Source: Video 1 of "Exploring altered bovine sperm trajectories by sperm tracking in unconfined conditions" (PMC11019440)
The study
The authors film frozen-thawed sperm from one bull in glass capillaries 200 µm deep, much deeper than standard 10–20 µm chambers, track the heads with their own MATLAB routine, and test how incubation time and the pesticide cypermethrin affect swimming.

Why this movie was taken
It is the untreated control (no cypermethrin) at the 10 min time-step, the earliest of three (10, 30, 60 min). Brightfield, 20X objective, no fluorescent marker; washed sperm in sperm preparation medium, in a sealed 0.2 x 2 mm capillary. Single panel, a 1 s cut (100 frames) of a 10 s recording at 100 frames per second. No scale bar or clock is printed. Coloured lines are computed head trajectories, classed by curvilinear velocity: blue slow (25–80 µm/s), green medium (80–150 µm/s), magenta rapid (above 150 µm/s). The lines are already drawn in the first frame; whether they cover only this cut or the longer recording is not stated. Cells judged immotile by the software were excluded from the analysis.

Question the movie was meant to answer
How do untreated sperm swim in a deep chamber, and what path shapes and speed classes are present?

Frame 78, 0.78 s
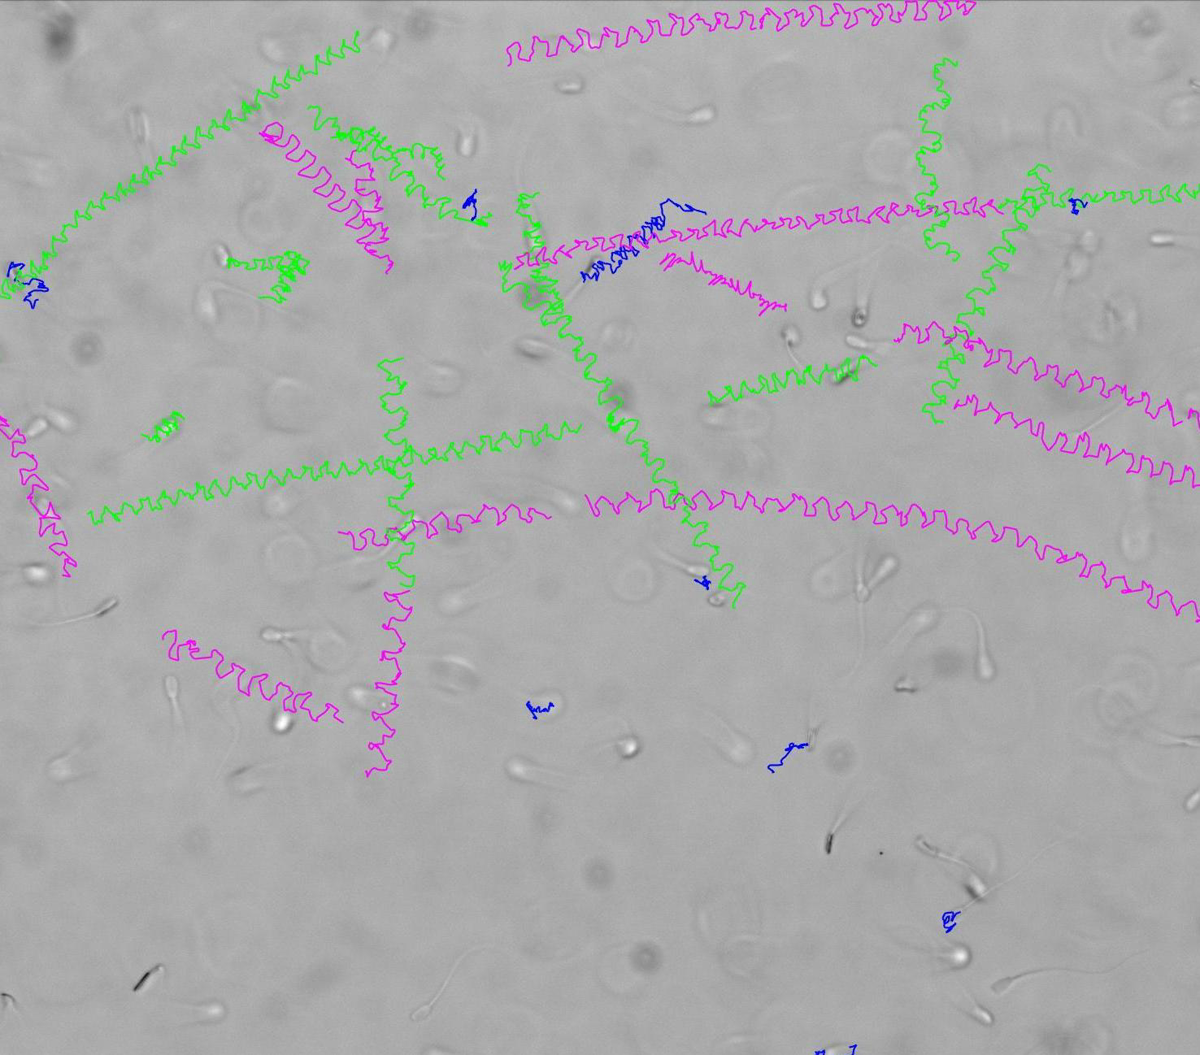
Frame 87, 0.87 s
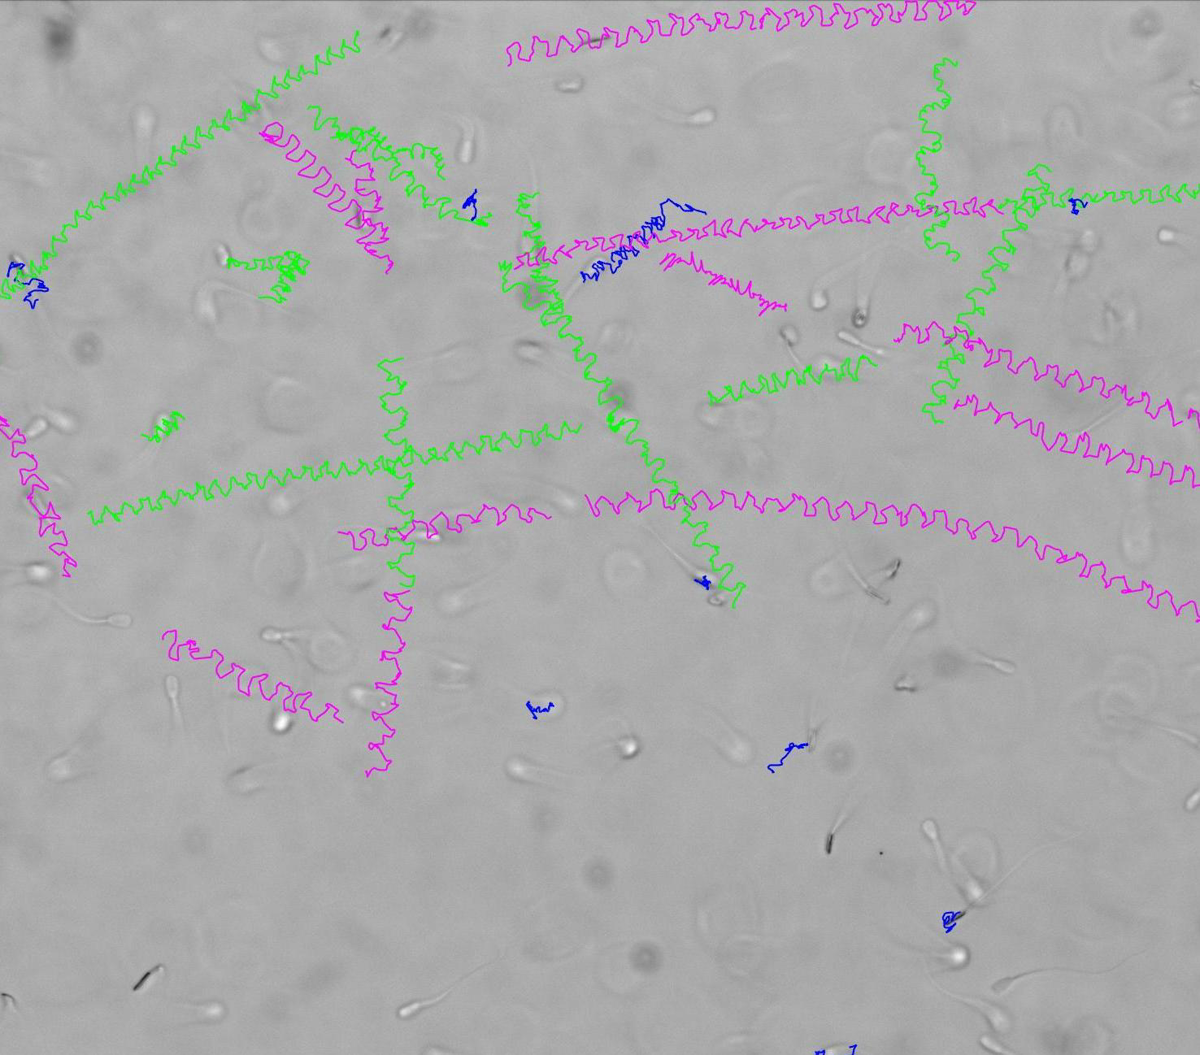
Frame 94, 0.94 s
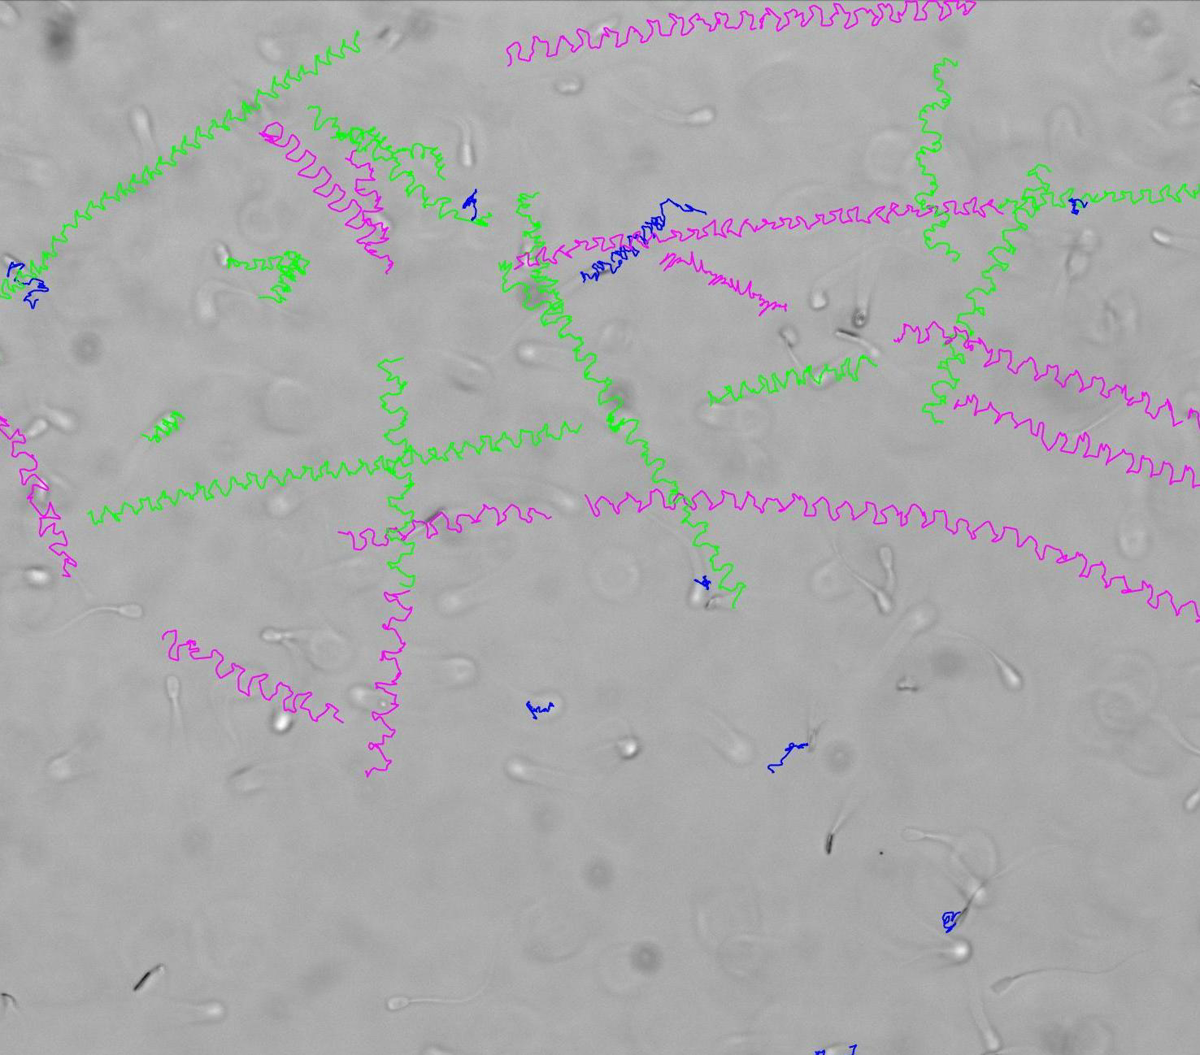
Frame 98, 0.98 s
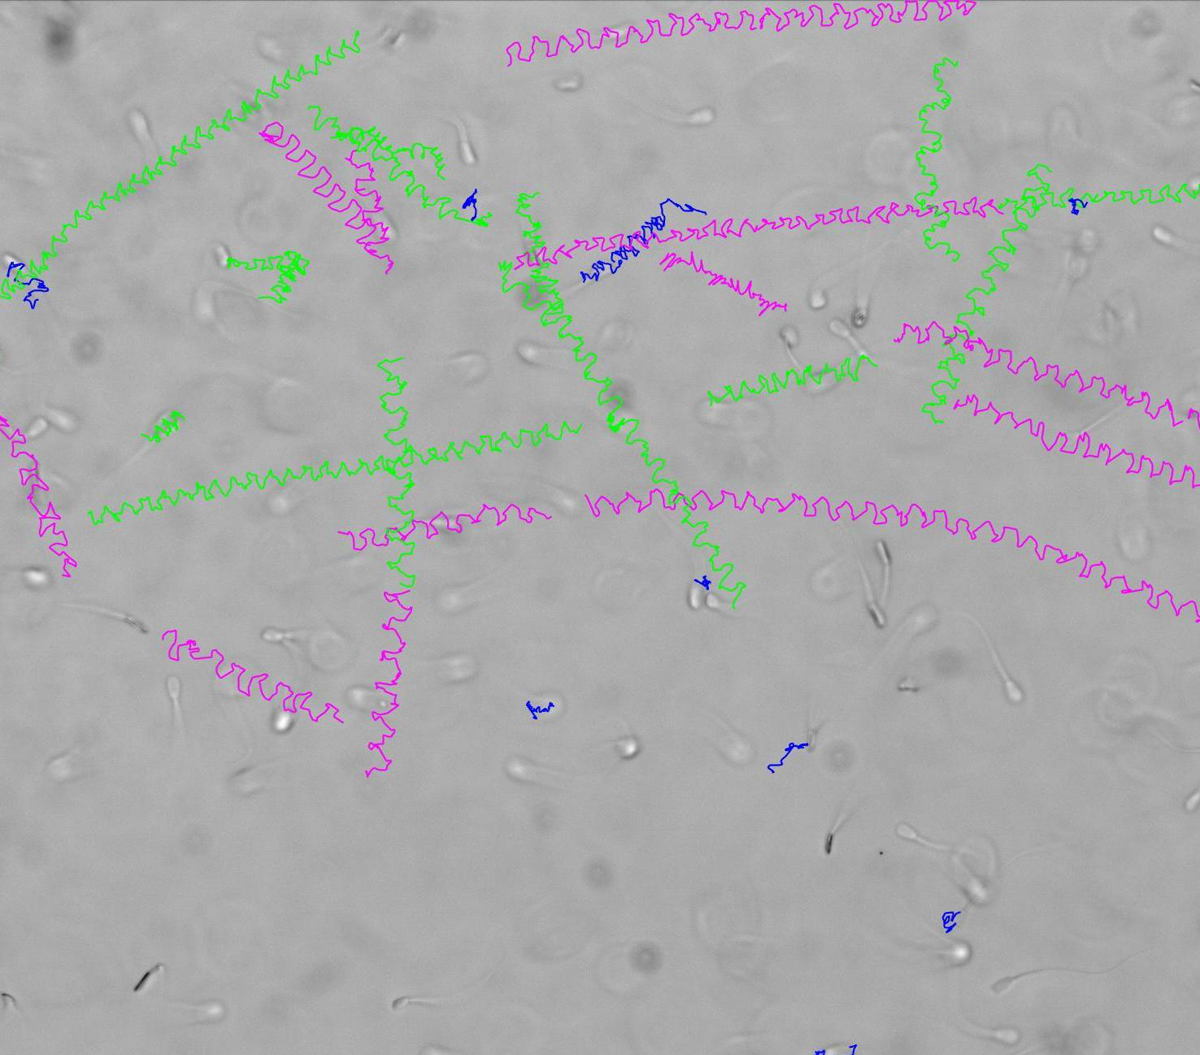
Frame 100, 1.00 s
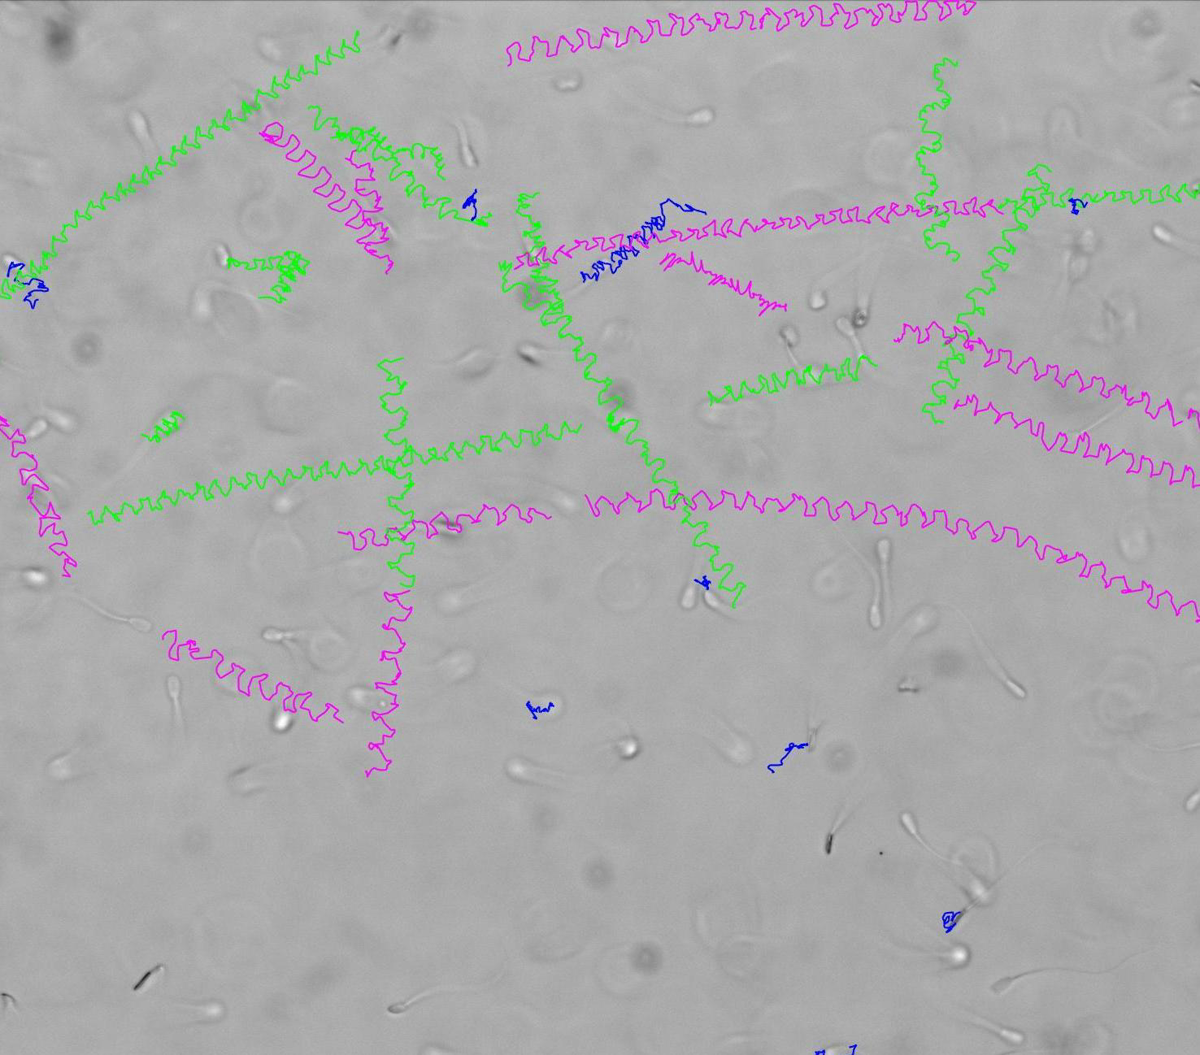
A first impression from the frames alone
A beating sperm reaches a stationary cell where a slow track is drawn, suggesting capture may create a slow cell. Seen: this sperm flips and swings while advancing roughly two head lengths over the cut. By about 0.91–1.00 s its head lies against or just beside a small stationary body. In the same interval its head passes over the small slow track, which is offset from that body. Inference: the slow track may record this same sperm after it is held or obstructed, so a cell beating normally could enter the slow class through an encounter and not through weakness. The notes described its strokes and small gains but not this meeting. A different cell at another time, or an offset in the drawn track, could also explain the slow line.

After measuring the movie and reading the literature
A sperm meets a resting sperm; outcome unclear
In one clip a swimming bull sperm draws level with another sperm that had been sitting still, and the resting one starts to move as they meet; the clip ends about a tenth of a second later, too soon to say whether the swimmer was held or just passed by.

What could not be tested comes first. Whether the swimmer was held needs seconds after contact, the start time of the slow track and the depth of both heads; this one-second file has none of them. The one test available, speed after contact, is mixed and leans towards slowing.

The meeting itself is real (1 event). A sperm that rolls, flashes dark edge-on and swings from side to side gains about 30 um over the cut. Its head crosses the blue cross and draws level with the small body around frames 88-91. That body is not inert: it is a second sperm, lying flat with a tail in frames 1-10, tipped to a ring by frame 13, still for about 0.75 s, and unfolding as the swimmer arrives.

Does contact slow the swimmer? Over the matched swings as wholes it does not: 26 px in frames 83-100, 28 px in 40-57. But most of that precedes contact. In frames 90-100 it gains 7 px, against 16.5 px in 47-57. Advance also varies widely in free swimming (5 to 65 um/s), and only ten frames and one earlier swing are compared. The heads part, from about 12 to 23 px between frames 97 and 100, mostly sideways. I put a simple pass at about 55%.

The slow cross is not a record of this pass. The tracker keeps only tracks of at least 100 points; this head overlies the cross for about 0.16 s, and no line follows the swimmer. In 3 of 3 lines checked, the cell is near the line's start at frame 1 and the line runs on after the cut. So the lines describe a longer recording, and the cross was probably drawn later (inference).

The paper's Fig 2A is the same field at another, probably later, instant. One end-on head touches the cross and the old resting site is empty. It could be the swimmer, the resting cell shifted by about 11 um, or a later visitor. The reader's idea therefore remains open.

In Video_3, the only other movie examined closely, 2 of 2 swimmers got past a clump of stuck heads. The paper's text does not discuss encounters; only its Fig 2 was opened as an image. Reversible tethering with continued beating is known in mouse sperm (PMC4354980), and agglutination of beating sperm in bull (PMC7463926).

The resting cell's movement at contact is seen once; its cause is untested, and it also moved unprompted early on. Separately, Supplementary Movies 2 (control) and 5 (cypermethrin) decode to identical frames, 100 of 100.

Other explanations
Who made the slow cross (one pool, 100%): (a) the swimmer, held after the cut - for: last position ~10 px from the Fig 2A head, no head on the cross in frames 1-70, halved advance after contact; against: heads parting at frame 100. ~30%. (b) the resting sperm, displaced - for: end-on look and size like the Fig 2A head, it moved early and at contact; against: must shift ~27 px (11 um). ~30%. (c) the central green-track sperm or another later visitor - for: its line ends ~45 px away and it is still at the top of that line at frame 100. ~25%. (d) tracker fragment, mislink or other. ~15%.
Why the resting cell moved (one pool): pushed by contact or flow ~55%; its own intermittent activity as in frames 1-13, coinciding by chance ~35%; touch-triggered beating ~10%. None tested.
A different depth, with only apparent contact, is not excluded: the heads look similarly in focus, but depth was not measured.

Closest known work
Nearest: PMC4354980 (opened by passages): mouse sperm tether loosely and reversibly to the chamber or other cells; a free swimmer becomes tethered, a tethered one releases, with little change in beat frequency on detachment. Same: transient holding alters swimming while the beat goes on. Differs: mouse, shallow chamber, events followed for seconds.
PMC7463926 (opened by passages): bovine sperm agglutinate head to head without inducers and stay viable and motile longer. Same species; differs in being stable clumps over hours.
PMC5864867 (not opened, abstract opening): collision and occlusion are a known sperm-tracking problem.
Left as new: only one bovine example of a meeting in a deep capillary. I found no paper measuring encounters as a share of a slow class, in 4 searches.

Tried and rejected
'No slowing at contact': withdrawn; it held for frames 83-100 but not for the post-contact part, 88-100 or 90-100, where advance is about half the matched value. Slow cross as a record of this very pass: rejected by the 100-point minimum and ~0.16 s overlap. Inert debris as the body: rejected, it has a tail and moves. Repeated frames in the main movie: none, 100 distinct hashes. Dating Fig 2A by the sperm at the end of the 340-555 magenta line: dropped, because a defocused stationary sperm sits there throughout the cut; the order and time gap remain inference. Automatic segmentation merged the two heads after frame 96, so positions there are hand-read (+/-3 px); flash peaks at 80-82 and 93-97 may be contaminated by the neighbour or overlay.

